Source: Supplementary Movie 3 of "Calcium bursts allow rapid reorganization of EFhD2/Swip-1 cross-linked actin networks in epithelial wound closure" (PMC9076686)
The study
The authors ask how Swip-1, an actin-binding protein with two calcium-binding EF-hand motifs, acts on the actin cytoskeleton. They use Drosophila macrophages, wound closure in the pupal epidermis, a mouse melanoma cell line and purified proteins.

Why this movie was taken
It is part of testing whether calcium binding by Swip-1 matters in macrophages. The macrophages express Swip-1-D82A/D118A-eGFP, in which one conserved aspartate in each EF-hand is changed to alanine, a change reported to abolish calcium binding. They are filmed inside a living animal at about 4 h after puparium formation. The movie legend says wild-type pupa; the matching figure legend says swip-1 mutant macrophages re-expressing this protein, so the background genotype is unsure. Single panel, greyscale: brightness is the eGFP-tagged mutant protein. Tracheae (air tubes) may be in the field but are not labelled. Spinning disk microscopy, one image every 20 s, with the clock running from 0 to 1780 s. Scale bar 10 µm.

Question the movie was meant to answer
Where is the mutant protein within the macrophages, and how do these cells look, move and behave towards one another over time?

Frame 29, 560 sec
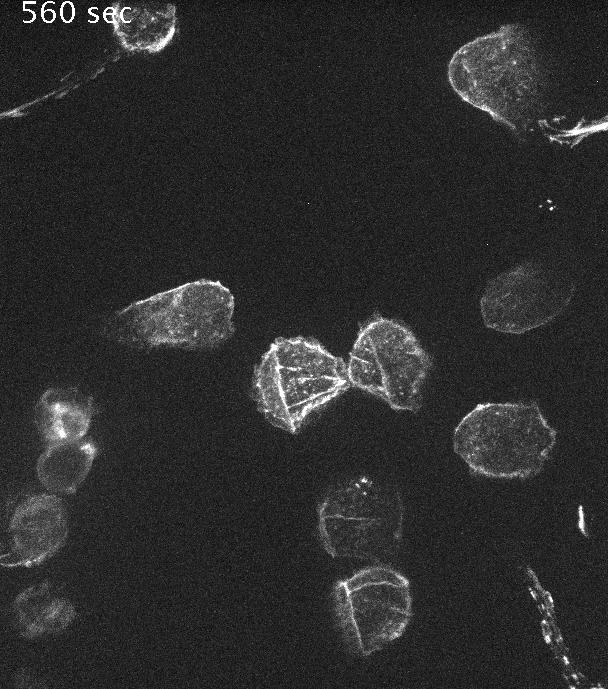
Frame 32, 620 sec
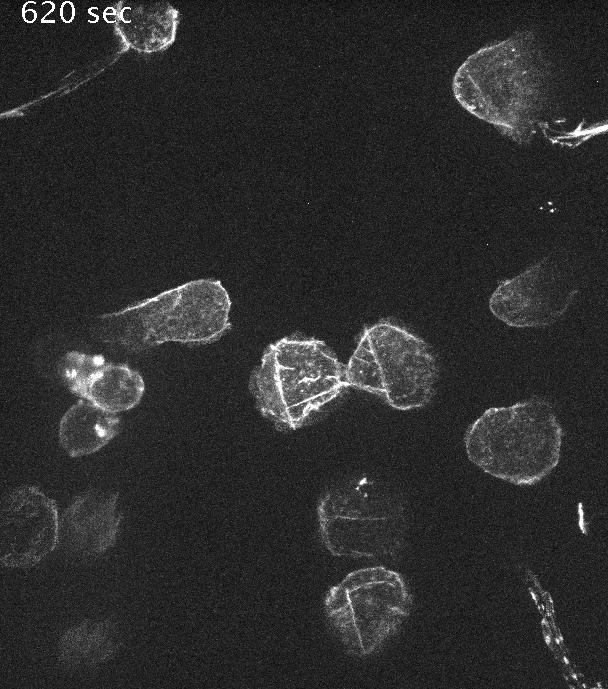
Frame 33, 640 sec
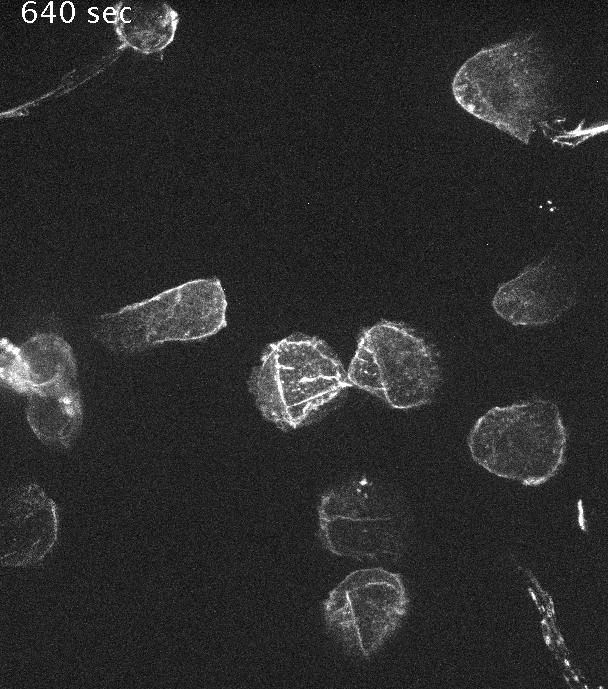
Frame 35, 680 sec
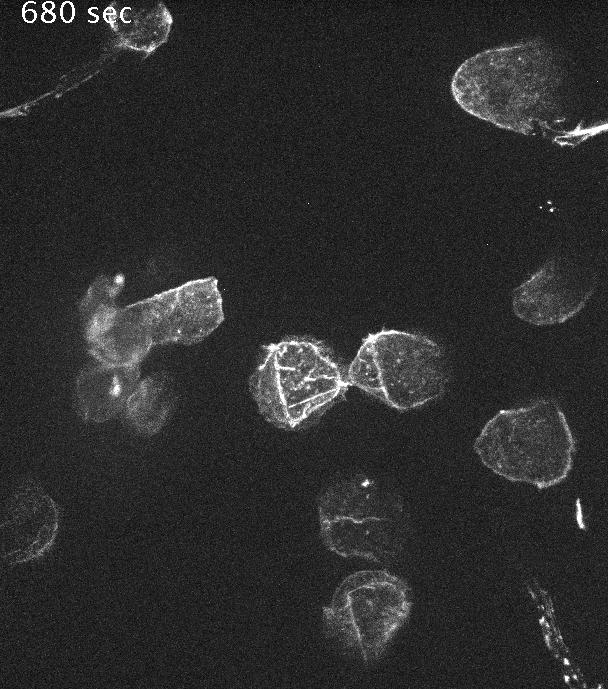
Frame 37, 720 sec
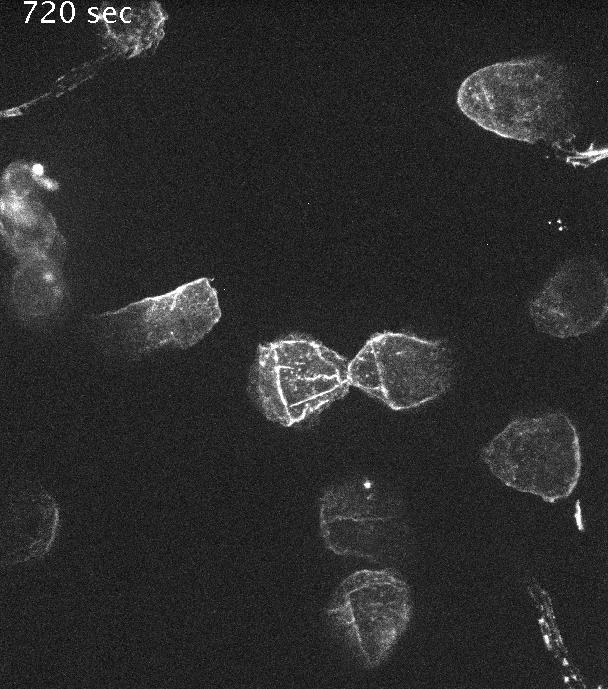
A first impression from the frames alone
A polarised cell keeps a lamella facing away from its partner for many minutes but does not leave. From about 740 s the frames show this cell with a sharp, bright end at the contact and a broad, faint lamella on the opposite side. This is the layout of the crawling cells, yet the body stays almost in place to 1780 s while the pointed and upper right cells travel many micrometres. It does not leave even during the 1000-1060 s gap, when no visible link holds it. The cell may be protruding and retracting in balance, slipping on the substrate, or held by an unseen link or an adhesion below the focal plane (inference). The system may be separating polarity from movement, so a contact could orient a cell without releasing it.

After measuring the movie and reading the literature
A cell faces away from neighbour but stays
In a living fly pupa, one macrophage spreads a broad sheet away from its neighbour but stays beside it for the rest of the film, whereas another pair with the same altered protein does come apart, so this is a single example resembling the "sticking" already known for colliding cells.

What holds this cell was not tested: there is no adhesion marker, no F-actin marker and no cut of the contact. A second pair with the same mutant protein also went against the reader's broader idea. What remains is one cell.

Macrophages that meet often turn, spread a sheet away from the contact and crawl off. In Movie 3 the right-hand cell of the central pair turns but does not go. From about 720-740 s it has a narrow bright end at the contact and a dim broad sheet opposite. The far edge advances about 7 µm between 400 and 880 s, then nearly stops. From 740 to 1780 s the cell's centre shifts net 1.0 µm, within the tissue drift, while the pointed cell moves 20.6 µm. Standing still is not unique: the two lower, unpolarised cells move 3.6 µm as a merged object.

The dim sheet is probably a real front. Its edge is soft, but two truly crawling cells have equally soft fronts. A tilt out of focus is not excluded, and flow could not be measured.

The visible gap lasts three frames, about 1000-1040 s, and is 0.5-0.8 µm wide; the partner then protrudes and contact returns. At typical speed the cell would have moved only about 2 µm, so staying then is weak evidence, and an unseen strand is possible. No recoil was seen when the link was lost, which speaks against a strongly loaded link.

Neither other movie repeats the sequence. In Movie 2, a pair with the same protein stays joined, then one cell turns away and clearly parts. In Movie 1, with wild-type protein, the link is lost, and the cell spreads back towards its partner and touches it on and off. So neither a mutant effect nor a general failure to leave is supported.

For this cell, incomplete repulsion, or sticking, is the best reading at 45%; holding by its own substrate adhesions, about 30%, cannot be told apart; slow repulsion not yet finished is also possible. The paper reports clusters, beta-integrin at contacts and longer focal adhesions, which fits the first two.

Fig. 2n is this pair, with an arrow for direction of movement, and ends as the gap opens. The later re-contact is not shown, so a reader might infer departure.

Sticking after repolarisation is known in neural crest: 25% of collisions, and most pairs with Src or FAK inhibited. What is left as new is one pupal macrophage example. A talin marker and a laser cut at the contact would separate the two main readings.

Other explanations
(1) Held by its own substrate adhesions or simply stalled, neighbour incidental: about 30%. For: longer focal adhesions for this genotype, no recoil, other slow cells. Against: the narrowed rear stays at the contact. Not separable from the best reading with these data.
(2) Ordinary slow repulsion caught before it finishes: about 12%. For: Movie 2 pair with the same protein turns away and then parts. Against: here at least 17 min pass after the layout appears.
(3) Balanced protrusion and retraction, or slipping: about 8%. For: 1-2 µm front wander. Against or untestable: wander depends on axis and threshold, and flow is unmeasurable.
(4) The sheet is just an out-of-focus part of a passive cell: about 5%. For: soft far edge; projection of this movie not stated. Against: the edge advanced about 7 µm, and two truly crawling cells have equally soft fronts.
(5) Drift, bleaching or repeated frames do not make the layout: drift about 1.5 µm, no identical frames, but drift does limit the body displacement figure. Label mean falls 58 to 31, which may affect fixed-threshold edges.

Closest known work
Nearest: PMC5161303 (opened), model of neural crest collisions, defines 'sticking': cells repolarise but cannot separate and stay connected and non-motile; it cites 25.1% of experimental collisions as sticking. Same outcome; differs in cell type and setting, both cells repolarise, no gap and re-contact.
PMC5988567 (opened): Src/FAK-inhibited neural crest cells have normal free-edge protrusions and traction but most fail to separate 60 min after colliding, because cell-matrix adhesions persist near the contact. Same separation of orientation from departure, with mechanism; differs in cells and cause.
PMC4398973 (opened): embryonic fly hemocytes repel with recoil; myosin II mutants stay longer in contact. Same lineage, different stage and outcome.
PMC4552721 (opened): protrusion away from contact promotes separation in neural crest doublets.
PMC8321020 (opened): contact repulsion in control and Shot mutant macrophages; this outcome not seen in passages read.
PMC9076686 (opened): source, as above.
Left as new: only one example of this outcome in a pupal macrophage, with a brief visible gap and re-contact by the partner. I found no such description in the papers my 7 searches returned.

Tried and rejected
Mutant-specific retention: rejected as unsupported; the Movie 2 mutant pair parts. My earlier statement that the Movie 1 wild-type pair does 'much the same' is withdrawn: its link is lost near 1140 s, the cell spreads back towards its partner, and it moves 5.4 µm over 740-1740 s; full-length tracking of that pair failed in a check, and a check gave about 10 µm by unsmoothed centroid while its mask grew. Crop phase correlation for drift was corrupted by passing cells and replaced by template match on trachea (the dot template failed). Threshold tracking merged the pair, replaced by watershed (shared boundary jitters about 1 µm). Watershed of the two lower cells merged them. Pair-axis 5 µm retraction not claimed. Lamella flow: synthetic shift recovered, but blank background also correlates at zero shift (r=0.156); the single -1.1 µm/min peak at 1000-1220 s was not confirmed at lag 2.

